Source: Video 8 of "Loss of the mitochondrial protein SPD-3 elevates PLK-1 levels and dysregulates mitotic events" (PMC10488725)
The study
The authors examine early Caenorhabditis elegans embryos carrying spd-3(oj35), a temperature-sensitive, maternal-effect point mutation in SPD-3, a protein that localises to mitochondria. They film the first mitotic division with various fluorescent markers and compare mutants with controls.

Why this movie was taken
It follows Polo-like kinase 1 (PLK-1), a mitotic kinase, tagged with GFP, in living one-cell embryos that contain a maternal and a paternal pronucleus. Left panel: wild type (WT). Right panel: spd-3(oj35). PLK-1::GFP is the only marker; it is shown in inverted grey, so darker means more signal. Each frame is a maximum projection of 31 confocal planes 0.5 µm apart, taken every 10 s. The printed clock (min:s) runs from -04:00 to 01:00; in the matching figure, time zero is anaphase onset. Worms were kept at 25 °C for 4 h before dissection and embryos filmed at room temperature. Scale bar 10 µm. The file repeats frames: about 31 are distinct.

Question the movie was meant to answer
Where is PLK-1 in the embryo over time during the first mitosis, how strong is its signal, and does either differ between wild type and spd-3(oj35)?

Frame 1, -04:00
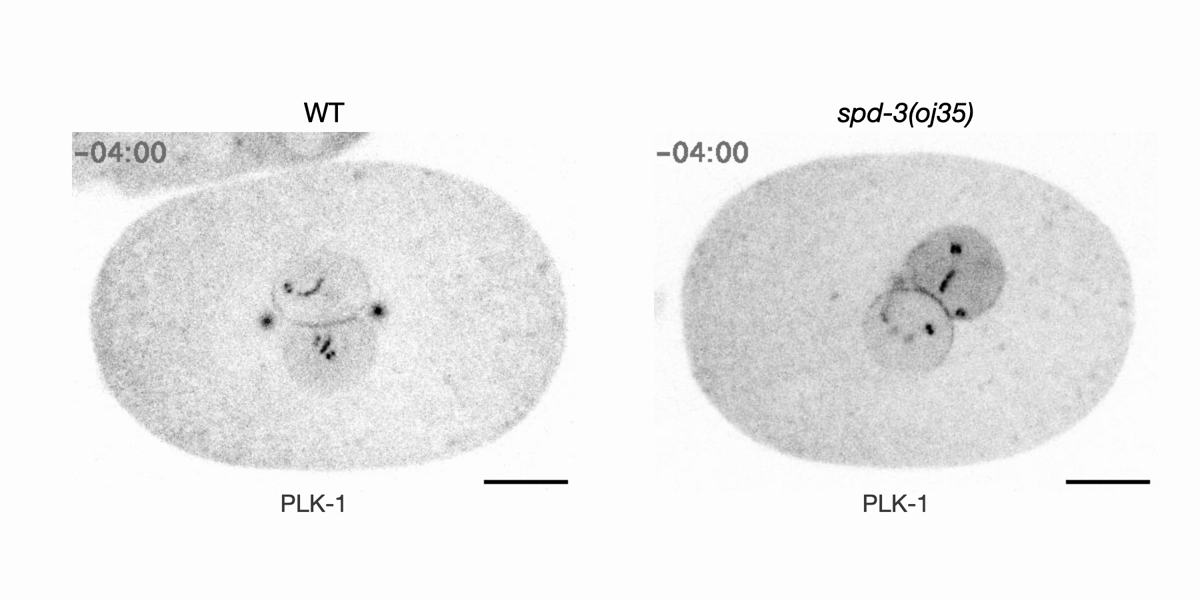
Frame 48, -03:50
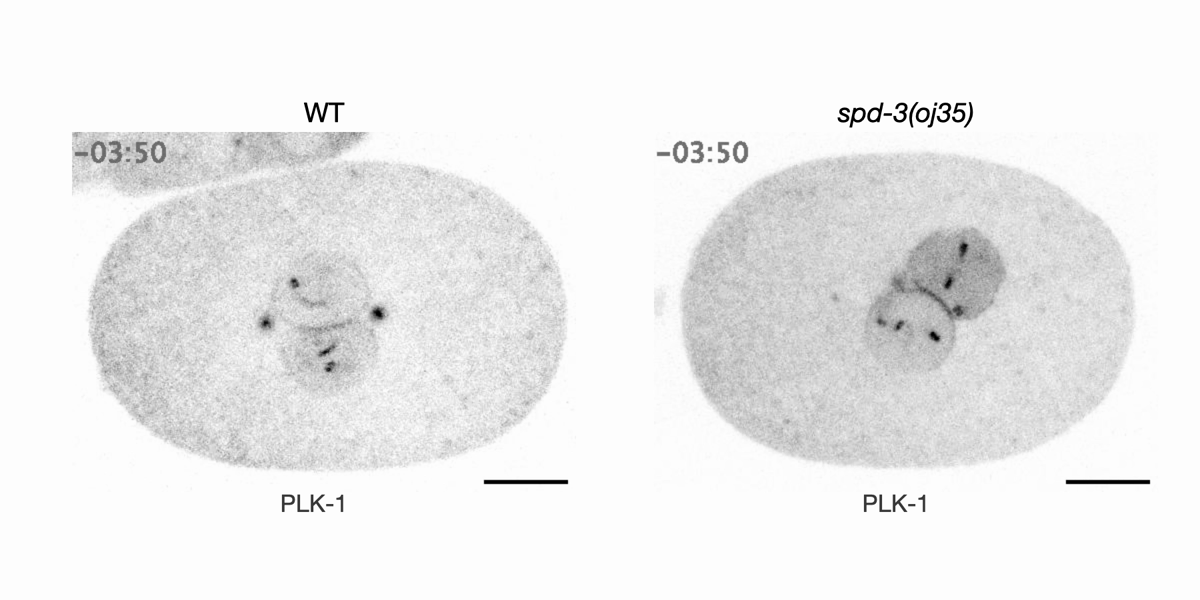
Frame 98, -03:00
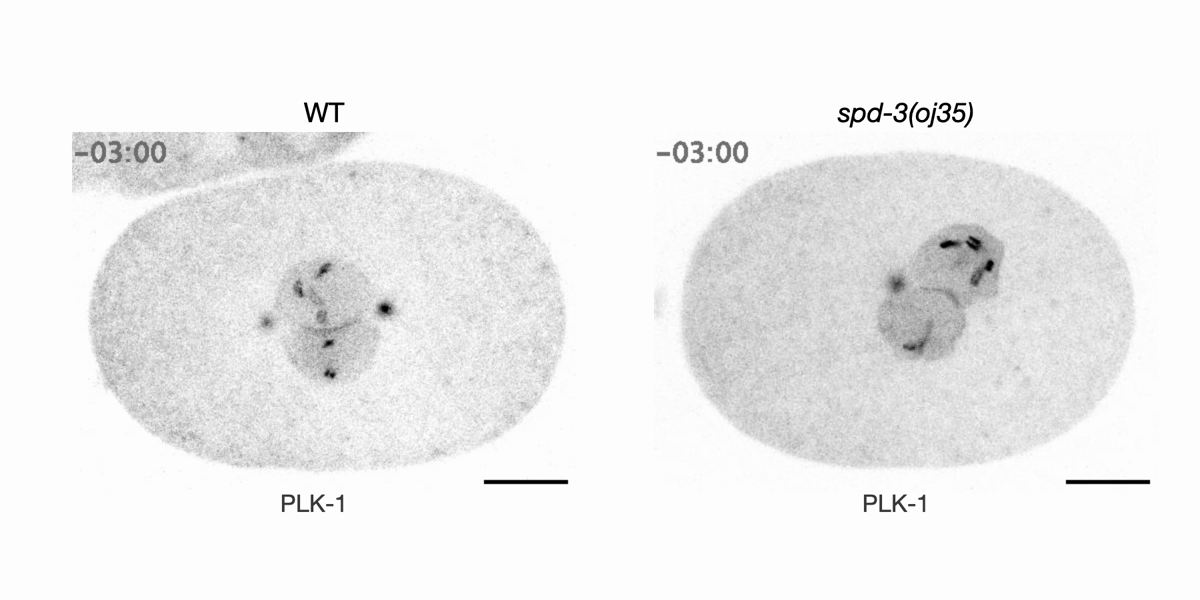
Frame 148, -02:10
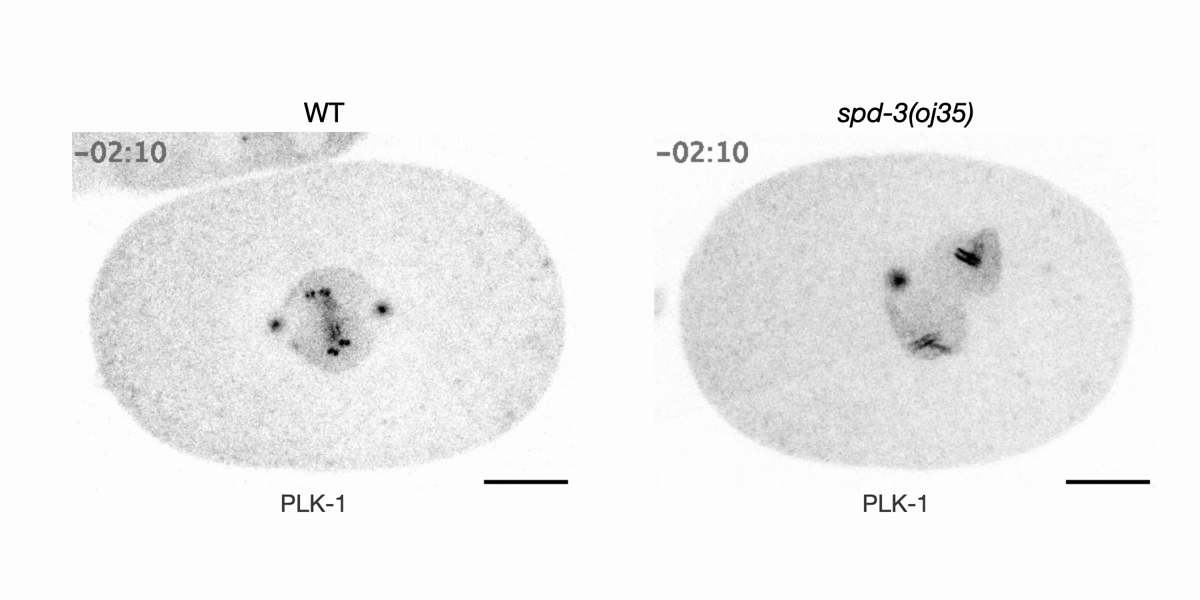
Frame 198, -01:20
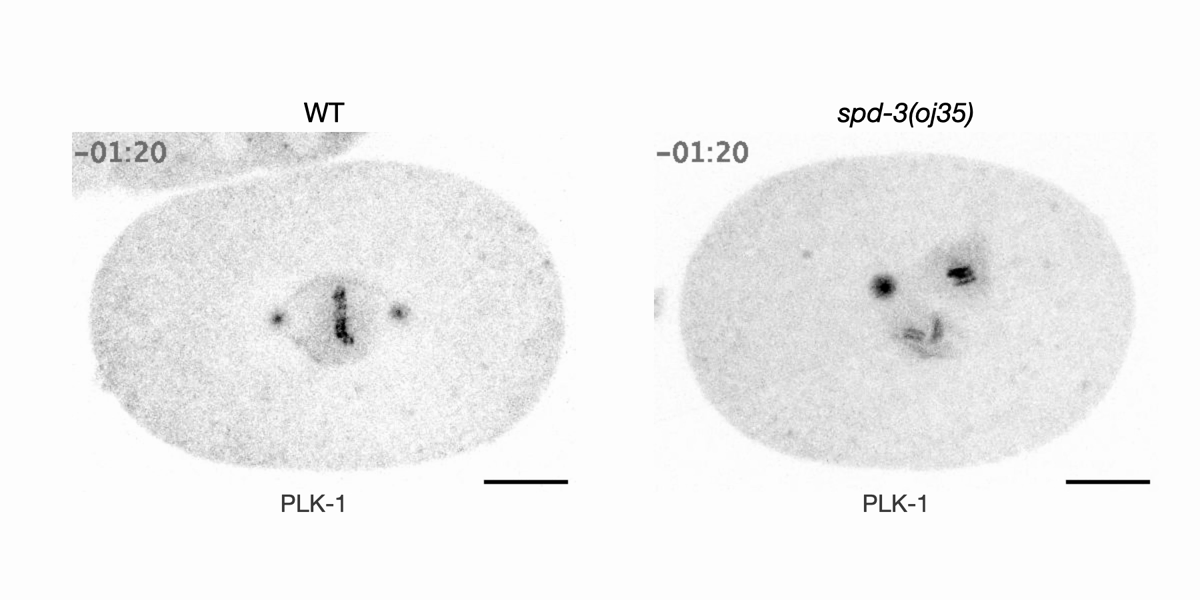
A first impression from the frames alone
The two mutant pronuclei start with unequal nuclear PLK-1, and the paler one catches up over about a minute. One pronucleus holds about 2.4 times the cytoplasmic PLK-1 level and its partner about 1.6 times at -04:00. Wild type has 1.8 and 2.0 times. The gap closes by -03:20 to -03:00 because the paler pronucleus gains PLK-1. The richer pronucleus also looks slightly larger, and it is the first to lose its round shape. Both share one cytoplasm, so cytoplasmic PLK-1 alone cannot explain the difference. Each pronucleus must differ in import, pore number, age since formation or local signals. Inference: a mitochondrial defect may desynchronise the parental pronuclei, for example through late meiotic exit or late decondensation of one of them.

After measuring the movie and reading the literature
Mutant's sperm nucleus probably fills with PLK-1 first
In one mitochondrial-mutant worm embryo, one of the two parental nuclei (probably the sperm-derived one) begins with about one and a half times as much of a cell-division enzyme as its partner and the two even out within about a minute, a difference the paper already plots from six embryos.

First, the limits. One mutant embryo was filmed with PLK-1, with no marker of parental origin, no import reporter and no unprojected stack, so neither parentage nor cause can be tested here.

The observation itself is right, in 1 of 1 mutant embryo. The two touching pronuclei begin with nucleoplasmic PLK-1 at 2.40 and 1.61 times the cytoplasm. Their ratio is about 1.5, with a within-image interval of 1.48 to 1.60 by boxes, and it falls to 1.04 [0.96-1.13] by -03:00. The paler nucleus gains raw signal while the cytoplasm fades, so it truly fills; the richer one also loses some. Unknown display gamma alters the size of the ratio but not the closing.

Three results narrow the story. Wild type is unequal too, 1.1 to 1.3-fold over the same minute, so the mutant differs in degree. The richer nucleus is not measurably larger. A later reversal that one mask suggested did not survive the box test, and I withdraw it.

Simple artefacts are unlikely. A maximum projection does not add thickness, and the cytoplasmic gradient is highest on the side of the paler nucleus. Depth attenuation cannot be fully excluded. The gradient marks the left as anterior, so the rich nucleus is probably the posterior, sperm-derived one. In 2 of 3 other movies opened, the right-hand mutant nucleus likewise deforms or loses lamina first.

The source paper reports this. Figure 5D separates male and female pronuclei in six embryos per genotype: the mutant male mean lies above the female and they meet near -2 minutes, with a smaller difference in wild type. The text says that the paternal pronucleus has more PLK-1 and links this to its earlier lamin loss. Figures 5A and S10A show this very embryo.

The first reader's interpretation is partly supported: the parental nuclei are out of step. Its proposed cause, late meiotic exit or decondensation, is untested. A larger male pronucleus before meeting favours earlier paternal maturation; unchanged mean prophase length does not. The authors favour male-associated centrosomes, which are enlarged in the mutant, though here the visible one sits between both nuclei. A pure delay of the maternal nucleus fits this embryo, but Figure 5D's lower female peak argues against it. Other zygote PLK-1 papers that I opened did not address parental inequality in the passages read. What is left as new is finer sampling of one embryo, so the score is low.

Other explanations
(1) Projection, depth or focus artefact: about 5-10%. For: stacks cannot be checked, and one mutant centrosome is dim or out of view until about -00:30, so depth matters in this embryo. Against: maximum projection does not add thickness, radii are similar, and the gap closes in about a minute in place; Fig 5D repeats the direction.
(2) Anterior-posterior cytoplasmic gradient: about 2%; it runs the wrong way.
(3) Leak from the richer nucleus: explains its later fall, perhaps 60% as a contributor; cannot explain the higher start. Untested.
Causes, none tested, not exclusive: (4) earlier paternal maturation or growth, about 25%. For: larger male pronucleus before meeting, Fig S7D. Against: not larger in this embryo, and mean meeting-to-breakdown time is not different (Fig S2E, n = 11), although its spread is wide. The first reader's late meiotic exit or decondensation is one untested form of this. (5) Local centrosomal supply, the authors' idea, about 35%. For: centrosomes are larger in the mutant (Fig S2D). Against: the visible centrosome here sits at the junction of both nuclei. (6) Other import or pore differences: the rest; Fig S7B shows no genotype difference in mean pore-protein NPP-22, and does not split it by parent.

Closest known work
PMC10488725 (source; passages and figures opened): same measurement, strain, direction and closing of the gap; only the 10 s sampling of one embryo is added. PMC7544505 (opened by keyword): PLK-1 drives zygotic lamina disassembly; no parental PLK-1 inequality in the passages read. PMC10355831 (opened by keyword): PLK-1 in pore disassembly; none in the passages read. PMC8956289 (abstract opening only, not opened): envelope scission by pulling forces.

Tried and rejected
Late reversal of the balance: seen with one mask, not with the box bootstrap; withdrawn. Size difference: not supported. Scale bar in pixels: not recovered. V7 lamin numbers use fixed untracked discs (left 125 to 18, right 31 to 11) and the movie starts after the right nucleus has already lost lamin; supporting only. Parental identity of wild-type nuclei could not be assigned after rotation. WT box ratios after about -02:40 are unreliable because nuclei merge and move under fixed discs. V2 begins too late.

